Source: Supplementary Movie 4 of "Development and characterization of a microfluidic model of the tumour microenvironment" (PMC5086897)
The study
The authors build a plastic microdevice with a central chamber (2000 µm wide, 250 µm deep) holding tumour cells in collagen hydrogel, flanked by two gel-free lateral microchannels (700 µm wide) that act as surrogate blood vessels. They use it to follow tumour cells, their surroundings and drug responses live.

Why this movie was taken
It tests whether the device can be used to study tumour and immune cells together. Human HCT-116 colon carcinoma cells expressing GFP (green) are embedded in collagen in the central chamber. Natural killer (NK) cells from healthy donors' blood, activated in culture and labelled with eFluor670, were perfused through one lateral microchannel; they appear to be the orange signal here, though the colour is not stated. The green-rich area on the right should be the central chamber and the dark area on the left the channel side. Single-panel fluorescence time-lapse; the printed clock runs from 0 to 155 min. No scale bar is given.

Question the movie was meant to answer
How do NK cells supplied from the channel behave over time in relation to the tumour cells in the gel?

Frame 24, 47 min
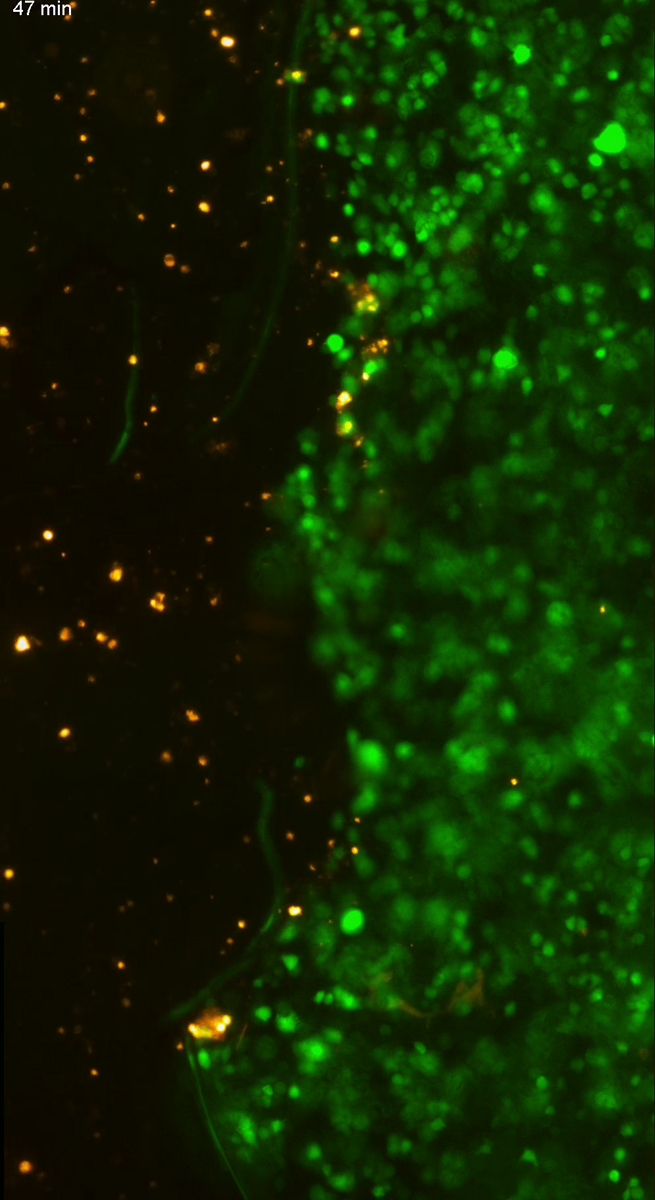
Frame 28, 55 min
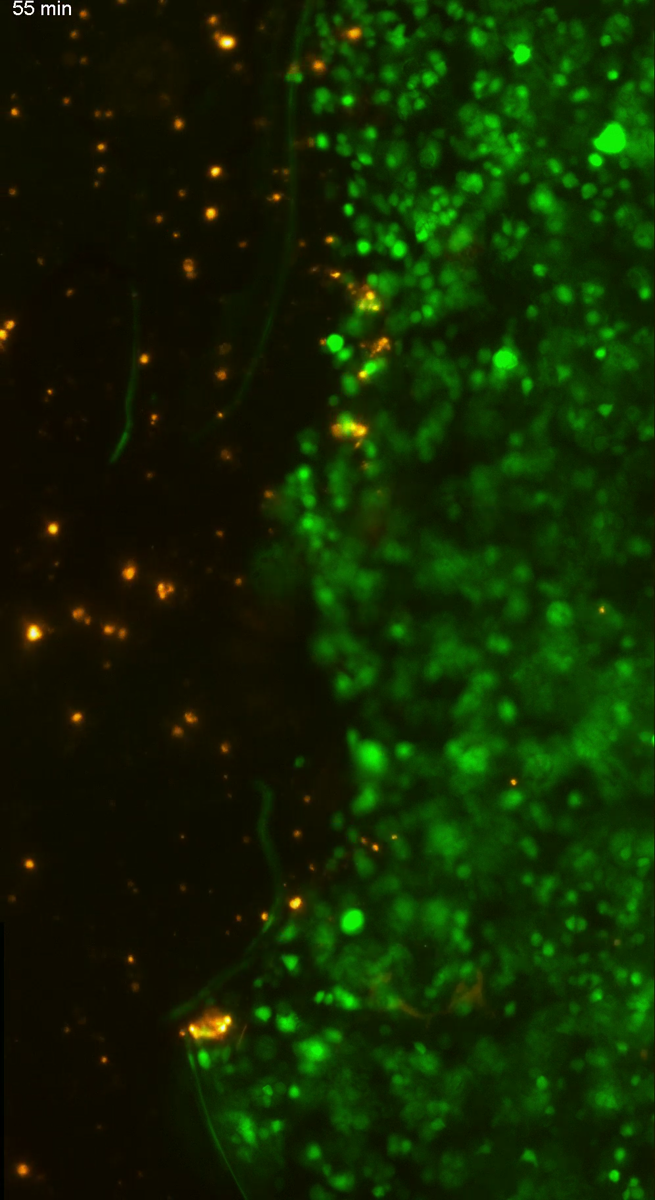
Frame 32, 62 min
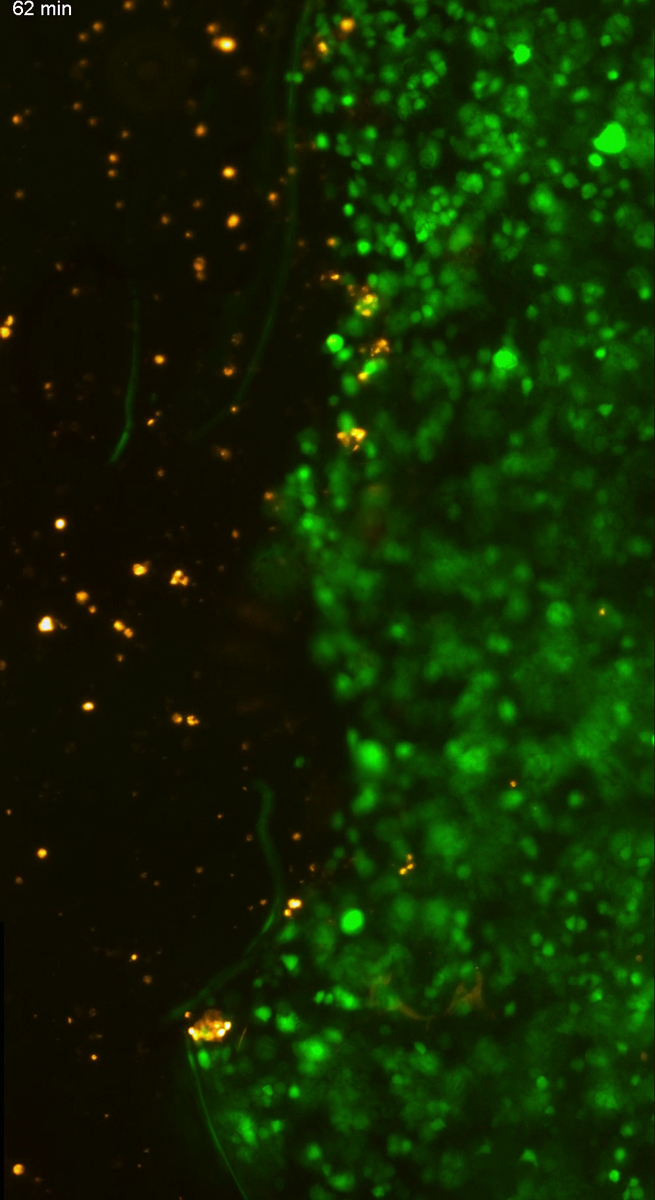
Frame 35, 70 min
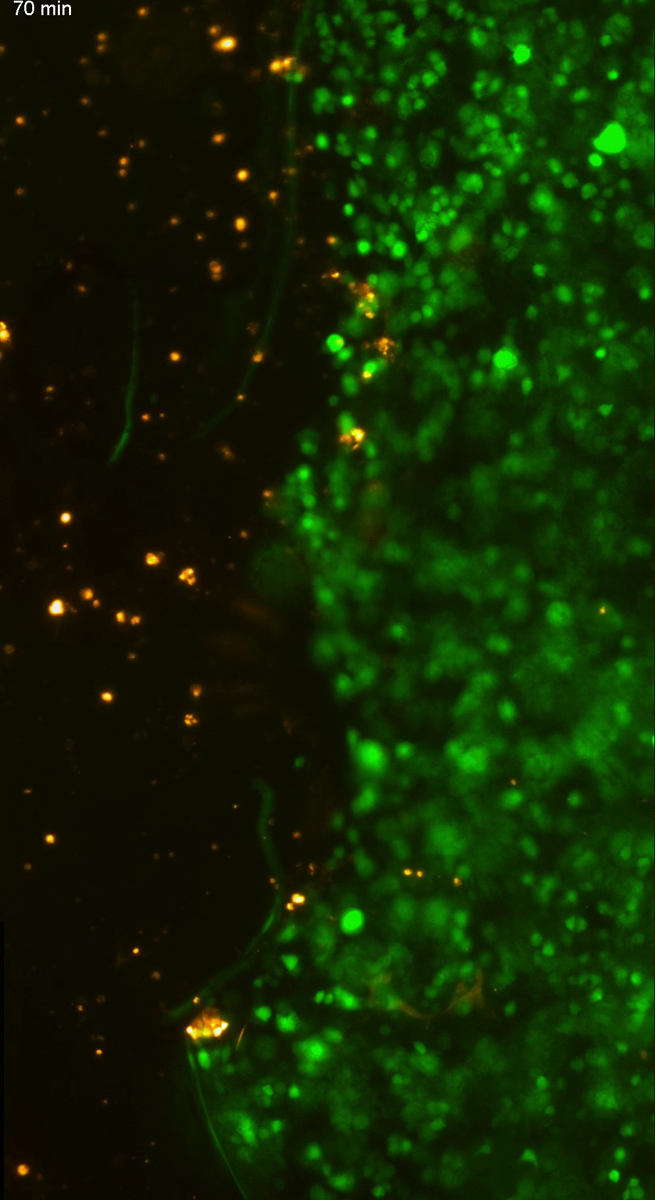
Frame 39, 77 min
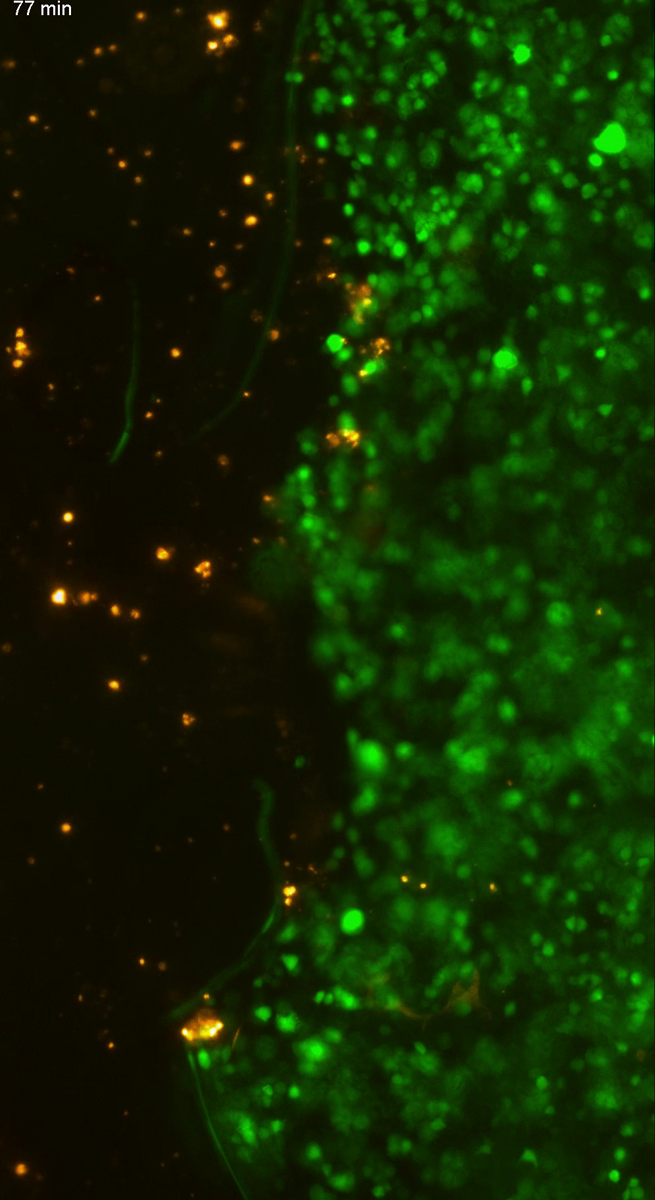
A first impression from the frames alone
Faint streaks and an arc of blurred bodies build up in the NK channel along a gel face that was almost dark at the start. Seen: from about 47–50 min, weak elongated streaks fan out in the bay. By about 97 min, parallel stripes overlie the blurred GFP dome, and by 120–152 min soft labelled bodies line the concave margin. They persist and strengthen, unlike drifting cells, and the notes do not explain them. Inference: NK cells or labelled debris may be collecting out of focus on, or in furrows of, the gel face, as on a filter. Other options are folds in a deforming collagen meniscus that scatter label, or radial matrix fibres put under tension by cells. If they are NK cells, recruitment here is underestimated because the focal plane misses it.

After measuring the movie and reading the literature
Streaks beside immune cells may be optical ghosts
Faint streaks really do build up along a curved gel edge, but all five long-lasting ones mostly pointed at a sharp immune cell in the channel, and 10 of 12 tracked cells there dimmed out of view, so the streaks may be distorted images of cells rather than a hidden crowd, although the optical cause was not tested.

What cannot be tested comes first: the movie has one focal plane and no brightfield, matrix signal or cell-free control, so the cause of the streaks is inferred.

Labelled natural killer (NK) cells drift from the channel towards a concave bay in the gel. Faint streaks and blurred bodies do build up there. Diffuse red rises from about zero to 3.5 grey levels by frame 53 while a channel control stays flat, with no image shift and little change in gel sharpness. Their colour matches NK cells. Frames 1-6 and 76 have altered display levels.

The streaks do not behave like a simple build-up of settled cells. All five long-lasting ones pointed, in 65-100% of detections, at a sharp cell on the channel side and rarely at one on the gel side; pooled, 79% against 35% with cells from other times. Gaps closed in four of five. The strongest single case is one nearly still cell: its streak appeared around frame 31, crept towards it, and dimmed along with it. Bright cells in the outer bay had a streak in 8 of 77 cell-frames early and 49 of 93 later. Ten of 12 tracked bay cells dimmed below half their peak before being lost, against 2 of 22 track ends in control areas.

Several measurements weaken this. Two of five streaks did not clearly beat the shifted-position test. Nearly half of the late bright cell-frames had no streak. Cells and streaks both run radially, which favours chance alignment. Losses do not move strictly outward, and a green body in the bay is unchanged.

I still favour stretched second images of cells at a moving, sloping surface, at about 55%. A gel lip, pillar flank or air meniscus could do this; none was seen. The authors' outline places much of the bay within a pillar although cells appear there, which is unexplained.

The arc is a separate matter. At three of the ten places where cells dimmed, a blurred ring later appeared and stayed. These are probably NK cells out of focus, so the first reader may be right for those few. I cannot say how much recruitment is missed.

The paper reports migration and penetration only; Supporting Figure 5 shows the features without comment. The bead movies cannot test them. The nearest paper opened concerns refraction at a drop's meniscus; what is left is one unproved instance. The practical lesson is caution: a cell vanishing at this edge should not be counted as having entered the gel.

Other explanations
1. NK cells or debris collecting out of focus, the first reader's idea. For: NK colour, rings, persistence, radial drift of cells towards the bay. Against for streaks: they lie ahead of a sharp cell in 5 of 5, and one moved to a nearly still cell and dimmed with it. About 25% for streaks, 70% for the arc rings.
2. A moving gel lip or film lifting cells out of focus. For: 10 of 12 bay cells dimmed, 3 came back as rings, and a green body was unaffected. Against: does not by itself give a streak beside a cell still sharp. About 12% alone, and may act together with the best explanation.
3. Radial fibres or labelled furrows. For: fan shape. Against: streaks shift and one disappears after its cell. About 5%; no matrix signal to test it.
4. Display, bleaching, drift, global focus or compression. Against: local rise, flat controls, zero shift. Under 3%.

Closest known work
Nearest opened: PMC9317764 (passages): refraction at the curved meniscus of a confined drop makes a dark ring. Same: a curved interface alters the image. Differs: brightfield, liquids of different index, no cells, no second images. Left as new: only this instance, streaks paired with labelled NK cells at a gel edge, with cause unproved.
PMC13518586 (opened in passages): NK cells imaged live in a hydrogel chip. Same: NK migration in gel. Differs: no streaks in the passages read.
PMC6632054 and PMC4352060 (search openings only, not opened): bubbles in microfluidic culture, and imaging of bubbles and cells by internal reflection. Neither opening describes this pattern.
Six searches found no match; they cover titles and abstracts only, so this is weak evidence.

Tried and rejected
Line-based streak tracking jumped between streaks and cells; used only for focus and drift checks. The first pairing test (40 detections, 70% within 6 px against 16%) treated repeats as independent, so it was replaced by counts per streak and a time-shift control. Cell track B was lost after frame 65, and the cell seems to reappear as a V-shaped spot at frames 69-75, so its loss is not permanent. Difference maps showed no bubble edge in green. A fixed mirror was rejected because one streak moved while its cell stood still. My earlier front speed of 1.4 µm/min is withdrawn as a general value: it came from two cells, and loss order is not consistent elsewhere. The first arc intensity attempt failed by a coding slip and was repeated.

